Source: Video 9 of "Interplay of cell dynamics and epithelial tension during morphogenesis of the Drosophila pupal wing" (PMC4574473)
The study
The authors film the wing epithelium of living Drosophila pupae, track its cells, and disturb the tissue with laser cuts or a dumpy mutation, to ask how mechanical stress and cell behaviour relate to wing shape.

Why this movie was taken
It is one of two movies in which a laser was used on the apical extracellular matrix between the wing margin and the surrounding cuticle, without cutting the wing itself. Here the cut is at the distal end; the companion movie has an anterior cut. The wing is otherwise wild type and expresses E-Cadherin:GFP (greyscale), which outlines cells at their apical junctions. Single panel, a stitched projection of the dorsal cell layer; hinge to the left, distal blade tip to the right, anterior up. The printed clock gives hours after puparium formation (hAPF), 20.0 to 32.5; frames are about 5 min apart. The text puts such cuts at about 22 hAPF; whether the first frame precedes the cut is not stated. No scale bar.

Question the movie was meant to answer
How do the wing and its cells behave over time when the distal matrix is cut?

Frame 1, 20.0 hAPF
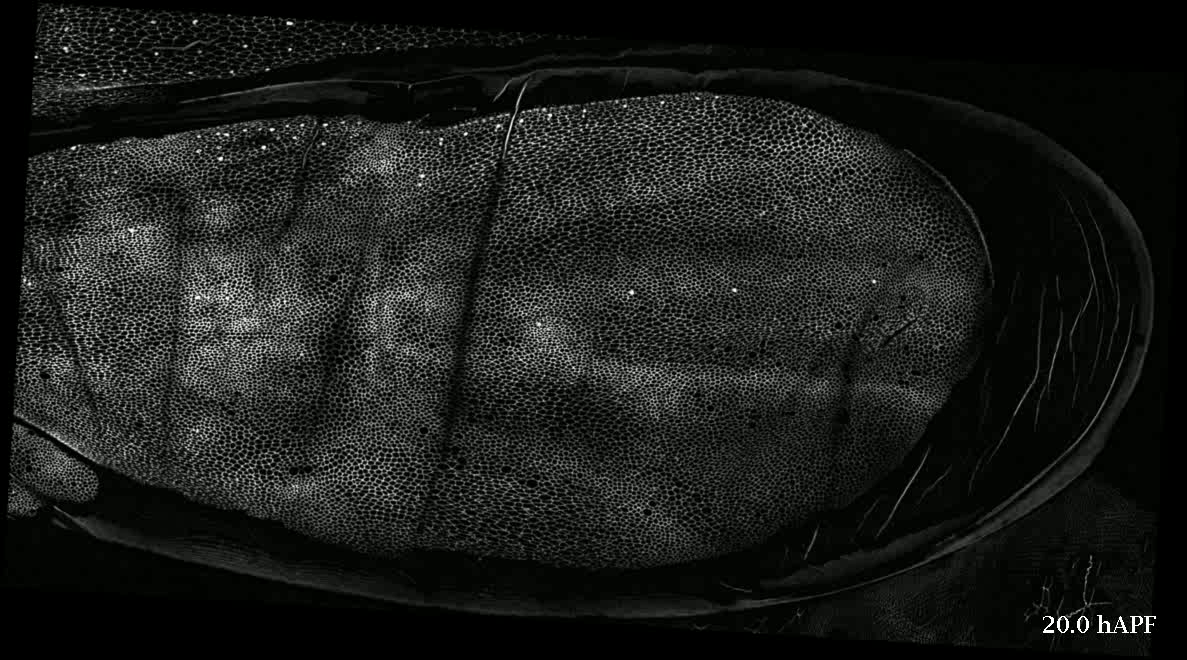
The pupal wing is a flattened epithelial sac, and we see its dorsal cell layer, with E-Cadherin:GFP marking the apical adherens junctions that bind the cells and transmit force between them. From other work, the hinge contracts at this stage and pulls on the blade, while extracellular matrix containing Dumpy tethers the wing to the surrounding cuticle; loss of Dumpy lowers the resulting proximal-distal tension [PMC7617321]. That tension normally lengthens the blade and narrows it through cell elongation, oriented division and neighbour exchange. Cutting the distal matrix asks whether that end's anchorage is needed: without it, hinge contraction should draw the tip proximally and the blade should lengthen less.

At 20.0 hAPF the blade is still broad, and its junctional network is continuous. Cells in the anterior and posterior parts of the proximal blade are already drawn out along the proximal-distal axis, about one and a half times as long as wide, whereas cells near the tip are compact. The proximal tissue has therefore probably been under tension already. Scattered larger, rounder profiles are probably mitotic cells, consistent with the divisions known at this age. The dark transverse bands are probably shadows of cuticle folds, since the cell lattice continues through or beside them.

A wide space separates the rounded distal margin from the cuticle. In the companion wing cut anteriorly, the tip still lies close to the cuticle at 21.5 hAPF, so this gap probably means the distal cut has been made and the tip has already withdrawn, although the cut itself is not shown.

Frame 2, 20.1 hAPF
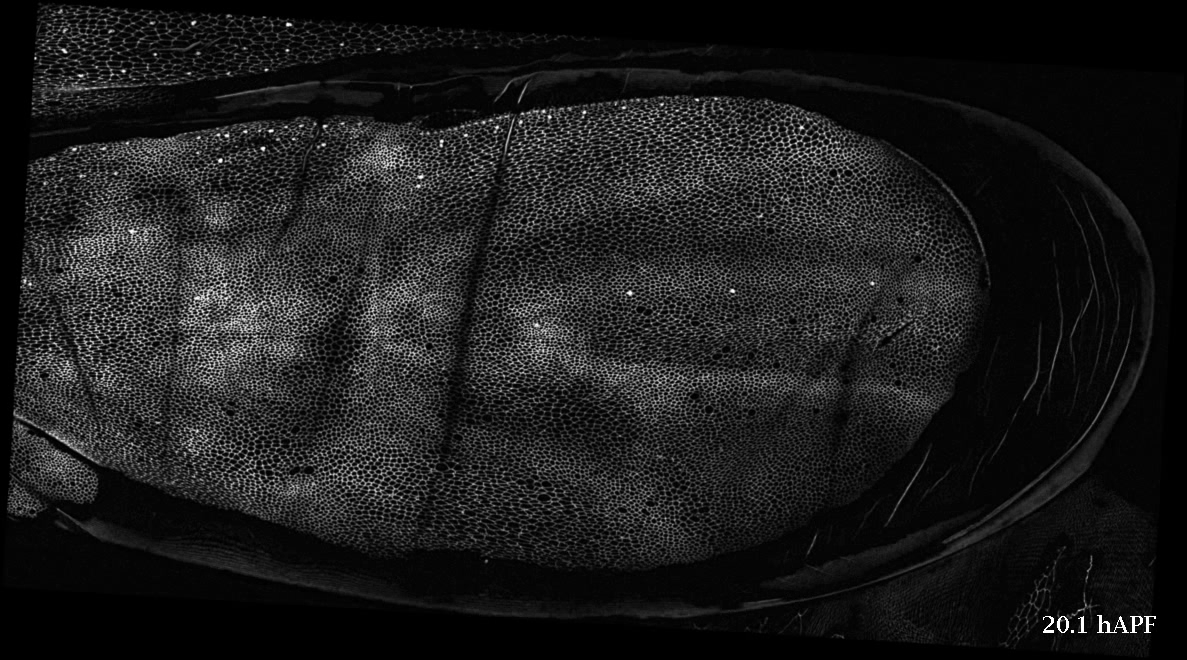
The distal blade may already be creeping toward the hinge. The three bright points spaced along the middle of the blade sit very slightly more proximal, as do the distal margin and the proximal blade, while landmarks in the hinge and the cuticle hardly move. The bright points are probably the three dorsal campaniform sensilla of vein L3 [PMC7252329], with small, cadherin-rich apices. That pattern would fit hinge contraction drawing in a poorly anchored blade, but the displacement is only about a quarter of a cell over one interval. It needs to persist before it counts as retraction, and it does not by itself tell us whether the cut has been made.

More large, round, dark-centred cells stand out across the blade, especially distally. Some epithelial cells have probably rounded up apically for mitosis, which can happen within minutes, although the sharper focus also makes such cells easier to see. Their neighbours remain joined in an unbroken junctional network without tearing, and the elongation already present in the proximal blade does not change, so any change in load is still being absorbed without visible reshaping.

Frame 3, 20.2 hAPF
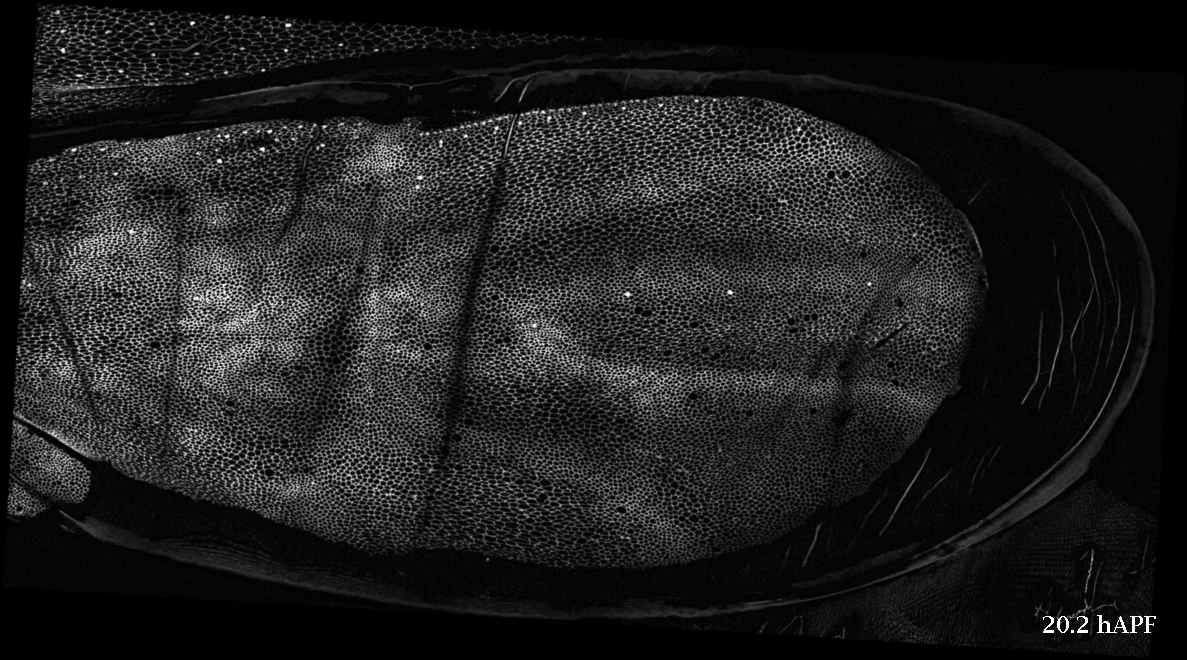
The blade keeps creeping toward the hinge, so the drift suspected at 20.1 hAPF has now persisted for a second interval. The three sensilla of L3 again sit slightly more proximal, and the proximal blade moves with them by about the same amount, while the hinge landmarks nearer the body move much less and the cuticle stays in place. The tissue that is shortening is therefore the hinge, and the blade is carried behind it. Hinge contraction pulling on a weakly anchored blade would explain this, but each step is less than half a cell wide, and normal movement at this age could also contribute. The frames do not show when the matrix was cut.

Mitosis probably continues throughout the blade. In the proximal region, several large, dark, round cells have lost that shape and others have appeared at different sites, a turnover within minutes that fits transient mitotic rounding, although focus could alter some. The junctional lattice remains continuous, and I see no clear neighbour exchange or change in the alignment of cell elongation.

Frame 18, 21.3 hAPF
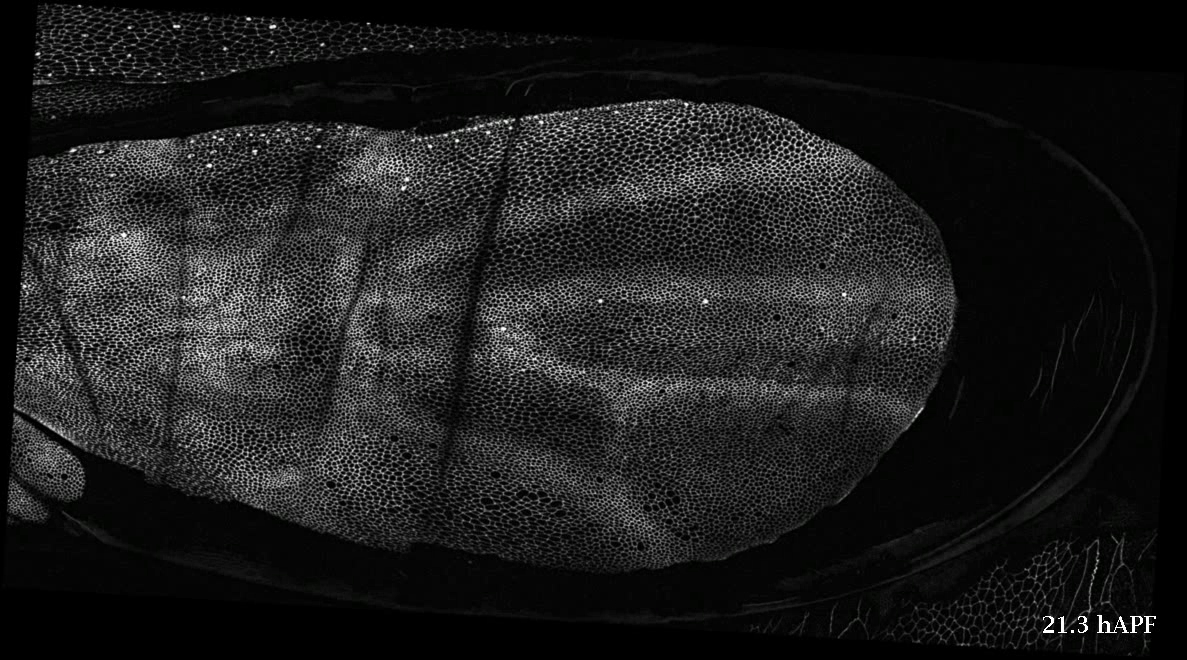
The blade is retreating toward the hinge, without an abrupt recoil that would mark the cut. The L3 sensilla and distal margin have moved proximally by similar amounts, about four cell widths at roughly three cells per hour, widening the gap to the stationary cuticle. The proximal blade travels just as far, whereas movement falls away steadily across the hinge toward the body. The hinge is therefore what shortens, by a little under a tenth, and the blade, with its sensillum spacing nearly unchanged, travels almost as a unit. Hinge contraction against a weakened distal tether would probably produce this.

The blade has not clearly narrowed. Cells slide relative to the fixed dark band across the proximal blade, supporting its reading as a cuticle shadow.

Cells near the anterior distal margin have become more compact, while those in the proximal blade keep their proximal-distal elongation, so tension has probably dropped first toward the freed edge.

Longitudinal bands of small, closely packed apices, probably proveins, now stand out between larger-celled interveins, although focus may contribute. Round, probably mitotic cells are sparser distally but now gather in a cluster in the posterior blade.

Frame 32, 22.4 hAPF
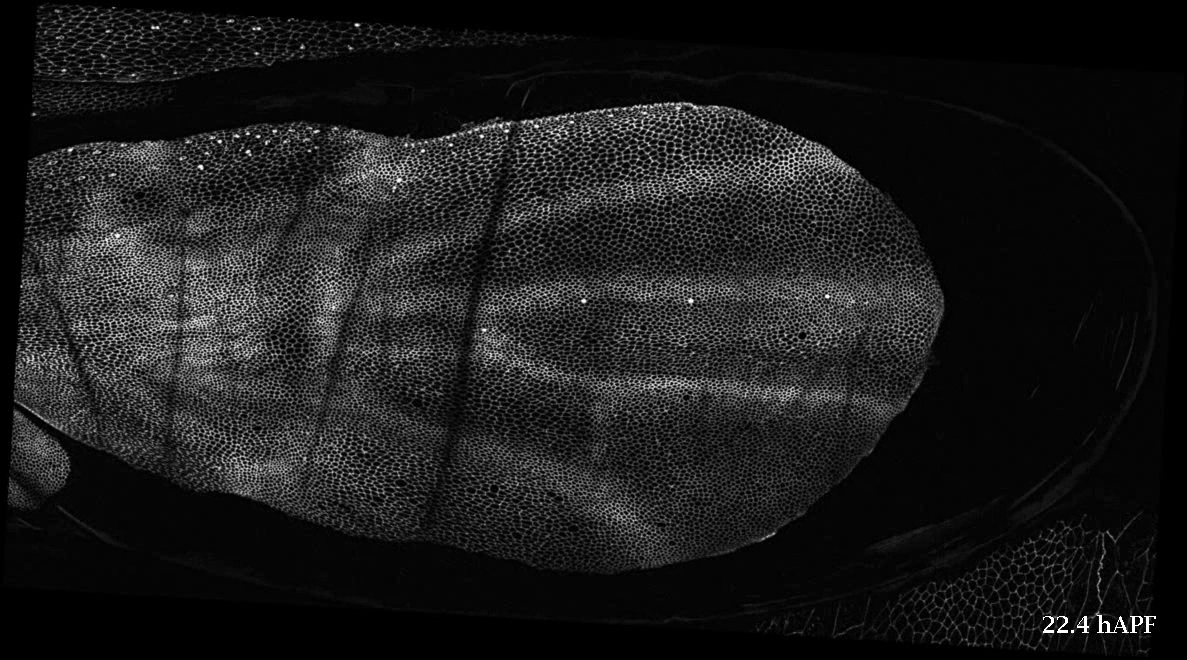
The hinge is contracting along the proximal-distal axis and hauling the blade toward it. The large-celled patch in the distal hinge has moved closer to the slower bright landmark near the body, and its apices look slightly smaller, so this stretch of hinge has shortened. Apical constriction would probably contribute.

The blade mostly travels with it, at a slower pace than before 21.3 hAPF. The L3 sensilla shift by similar amounts and the distal margin moves about as far or slightly less, but the tissue at the hinge-blade boundary moves further than the sensilla, so the proximal blade has begun to lengthen, by about one cell. Blade width barely changes. Hinge pull is therefore going mainly into displacement, as expected if distal anchorage is weak. The margin advances smoothly even around 22 hAPF, with no recoil to date the cut.

In the posterior blade, the clusters of rounded cells have largely gone by now, probably because that group of mitoses has finished. Provein bands are clearer.

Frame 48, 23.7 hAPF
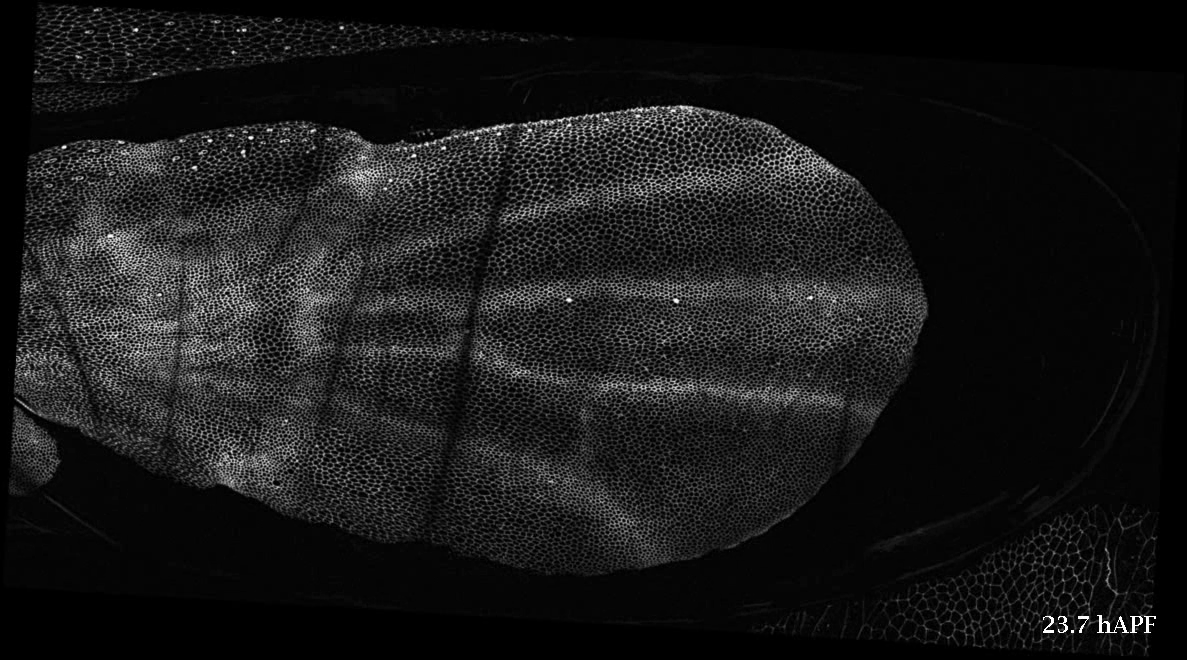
The hinge keeps contracting and the blade keeps riding toward it, more slowly than before and with its proximal part stretching a little. The three L3 sensilla and the distal margin have all moved proximally by nearly the same amount, while the bright landmark near the body has moved about half as far, so the tissue between them has shortened further. The hinge-blade boundary and the tissue between L3 and L4 have moved further than the sensilla, lengthening the proximal blade by nearly another cell, and the two distal sensilla have drawn very slightly together. Blade width is essentially unchanged. There is no recoil, so the pull is still relieved mainly by translation, as expected of a weakly held tip.

The hinge-blade junction is also becoming more sharply indented at the anterior margin, and a shallow notch now shows on the posterior hinge margin. The contracting hinge is probably drawing in its edges.

Cells in the anterior proximal blade are losing their proximal-distal elongation, so tissue tension there is probably relaxing. Large, rounded cells are now scarce, so mitosis has probably waned. Provein patterning continues despite the altered mechanics: the posterior crossvein, faint before, now shows more clearly as a band of small apices joining L4 toward L5.

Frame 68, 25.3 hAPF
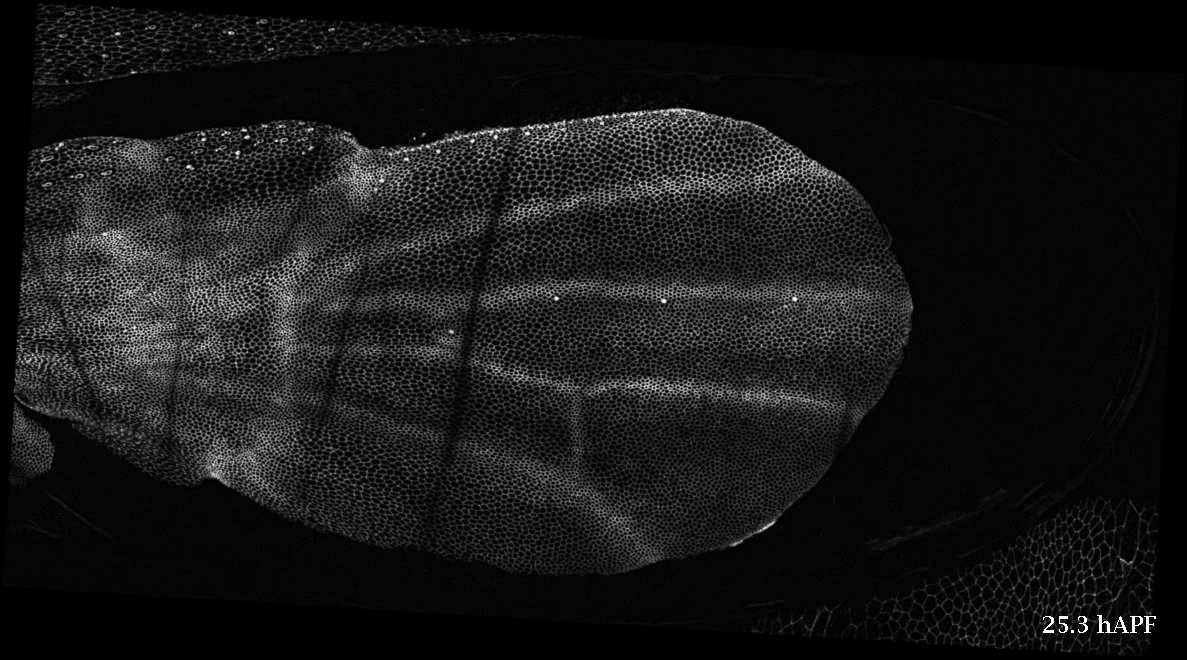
The hinge continues to shorten, and the proximal blade stretches behind it. The large-celled patch in the distal hinge has moved closer to the slower bright landmark near the body, but its apices are about the same size as at 23.7 hAPF. Further constriction of that patch therefore does not explain this stretch of shortening; neighbour exchange, cell loss or shape change elsewhere in the hinge probably contribute. Just distal to the patch, small, cadherin-rich apices now form a sharper transverse band.

The L3 sensilla and distal margin move by similar amounts at a slow, still declining pace, while the transverse band moves about half as far again, so the proximal blade has lengthened by about another cell. The two distal sensilla draw together by about half a cell. Blade width is nearly unchanged.

Cells across much of the blade continue to lose their proximal-distal elongation, most clearly between L3 and L4 and in the proximal anterior and posterior blade, so the blade is probably relaxing stress even as its base is stretched.

A bright spot between L3 and L4, probably the single sensillum of the anterior crossvein [PMC7252329], has slid out from beneath the dark band, which further supports the shadow reading.

The posterior crossvein has sharpened into a narrow file of small apices, so vein refinement continues despite the altered tension.

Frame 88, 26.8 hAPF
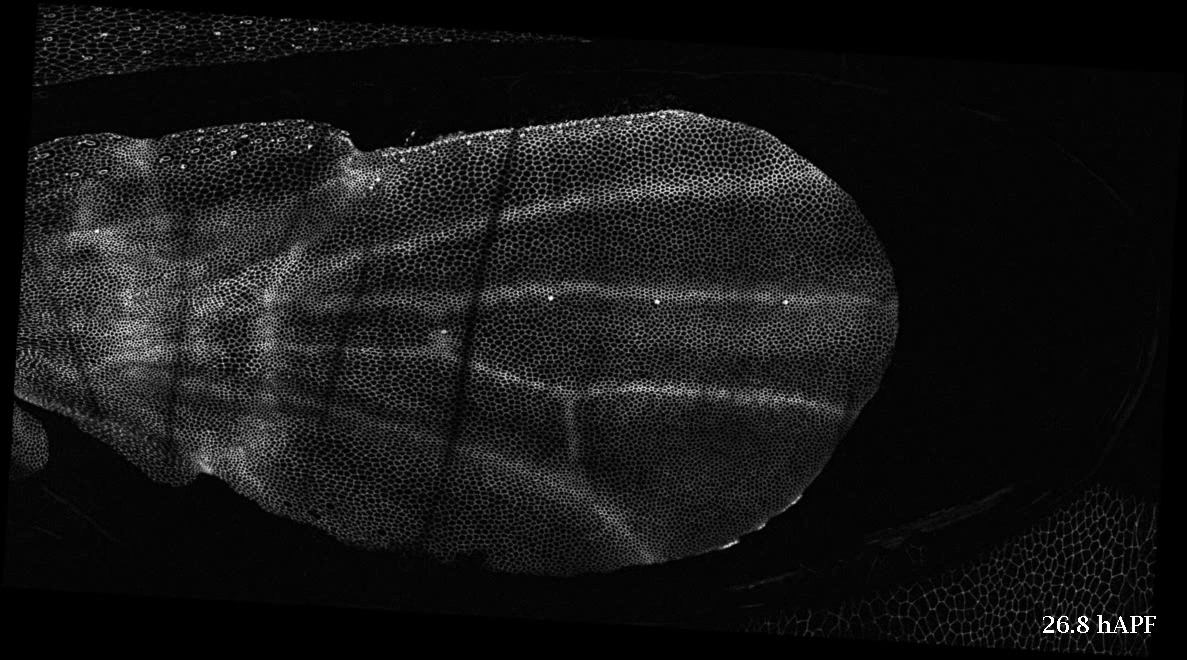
The hinge keeps shortening, but less and less of its pull moves the blade. The transverse band of small apices at the hinge-blade boundary moves proximally two to three times as far as the L3 sensilla, so the tissue between them lengthens by one to two cell diameters, the largest proximal stretch so far. The large-celled hinge patch just proximal to the band is carried along with it, making simple recruitment of cells into the band less likely. The sensilla themselves have slowed to about half a cell per hour or slightly more.

At the other end, the distal margin retreats slightly further than the most distal sensillum, so the tip may shorten by a fraction of a cell, while sensillum spacing and blade width barely change. Weak distal anchorage could let the tip relax, while viscous drag or remaining side tethers might resist proximally. Out-of-plane curling could also shorten the projected tip.

Blade cells are now less elongated than at 25.3 hAPF, close to isotropic between the distal parts of L3 and L4.

Apices around the presumed anterior crossvein sensillum now form a tighter cluster, and the longitudinal veins look narrower, so vein refinement continues.

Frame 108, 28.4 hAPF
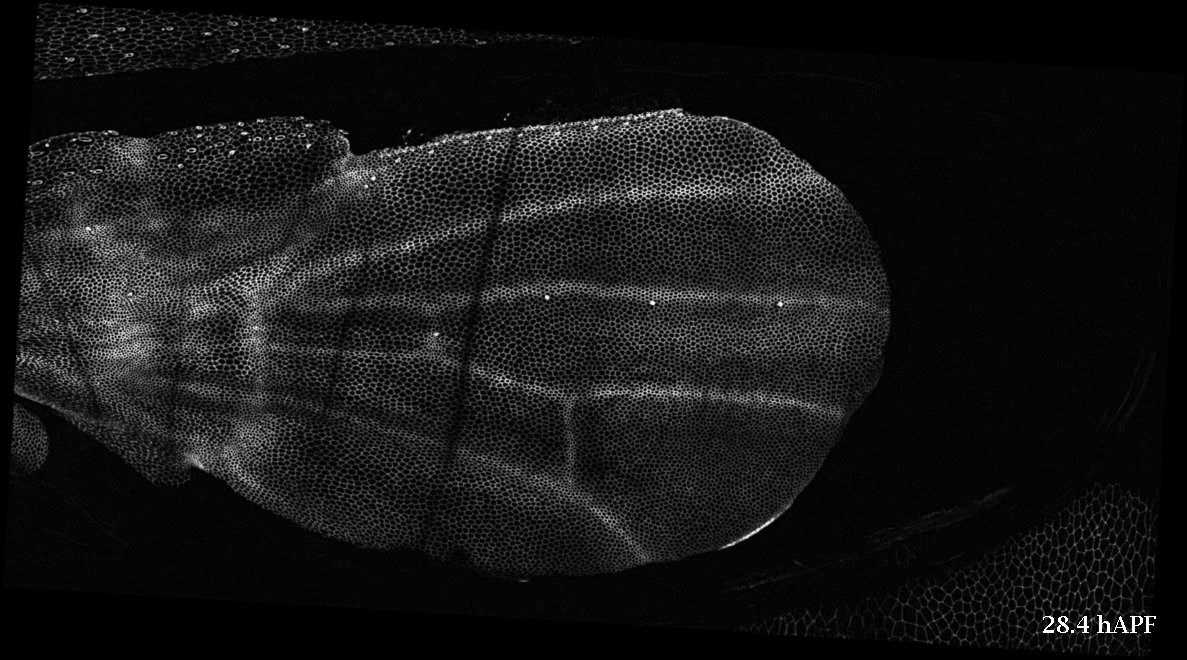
The hinge continues to narrow, while its shortening has nearly stopped, and its pull stretches the proximal blade rather than carrying the whole blade equally. Its anterior and posterior notches have drawn closer together by more than a cell, consistent with contraction pulling in the edges of the neck. The bright landmark near the body and a spot in the central hinge now travel equally far, and only slightly less than the transverse band, so the visible hinge is mostly carried as a unit and much of the active shortening probably lies nearer the body.

Across the proximal blade the displacement falls off: most at the band, less at the presumed anterior crossvein sensillum, least at the most proximal L3 sensillum. That gradient continues the stretch described at 26.8 hAPF. The distal margin again retreats a little more than the sensilla, so the tip may shorten by a fraction of a cell. Blade width is still nearly constant, so little narrowing accompanies the proximal stretch.

Small cadherin-rich spots stand out more along the anterior margin, probably developing bristle organs.

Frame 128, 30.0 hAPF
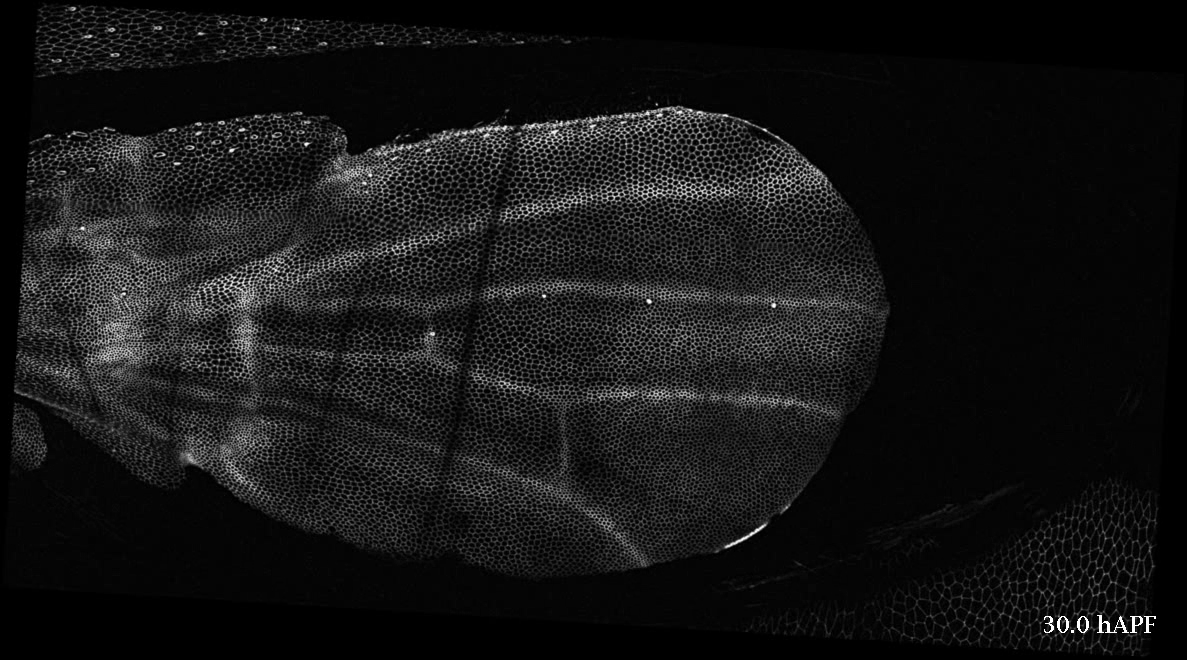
The blade is nearing a halt while the hinge still pulls gently. The transverse band and the landmark near the body both shift only about a cell or so, almost equally, so the visible hinge is mostly carried proximally, and further shortening probably lies beyond view. The notches shift proximally with the hinge, and the neck between them hardly narrows any more.

The anterior crossvein sensillum and the most proximal L3 sensillum both move by only about half a cell, less than the band, so the slight stretch that remains is confined to the base of the blade between band and crossvein.

At the tip, the distal margin and the most distal sensillum creep toward the hinge by similar amounts, just under a cell, so tip length is unchanged. Along the anterior distal margin a bright rim now stands off behind a dark crescent, so that edge is probably bending out of the imaged plane.

The posterior crossvein moves further than nearby L3, suggesting mild shear. A narrow file of small apices now links L3 and L4 through the sensillum, confirming that the anterior crossvein is forming.

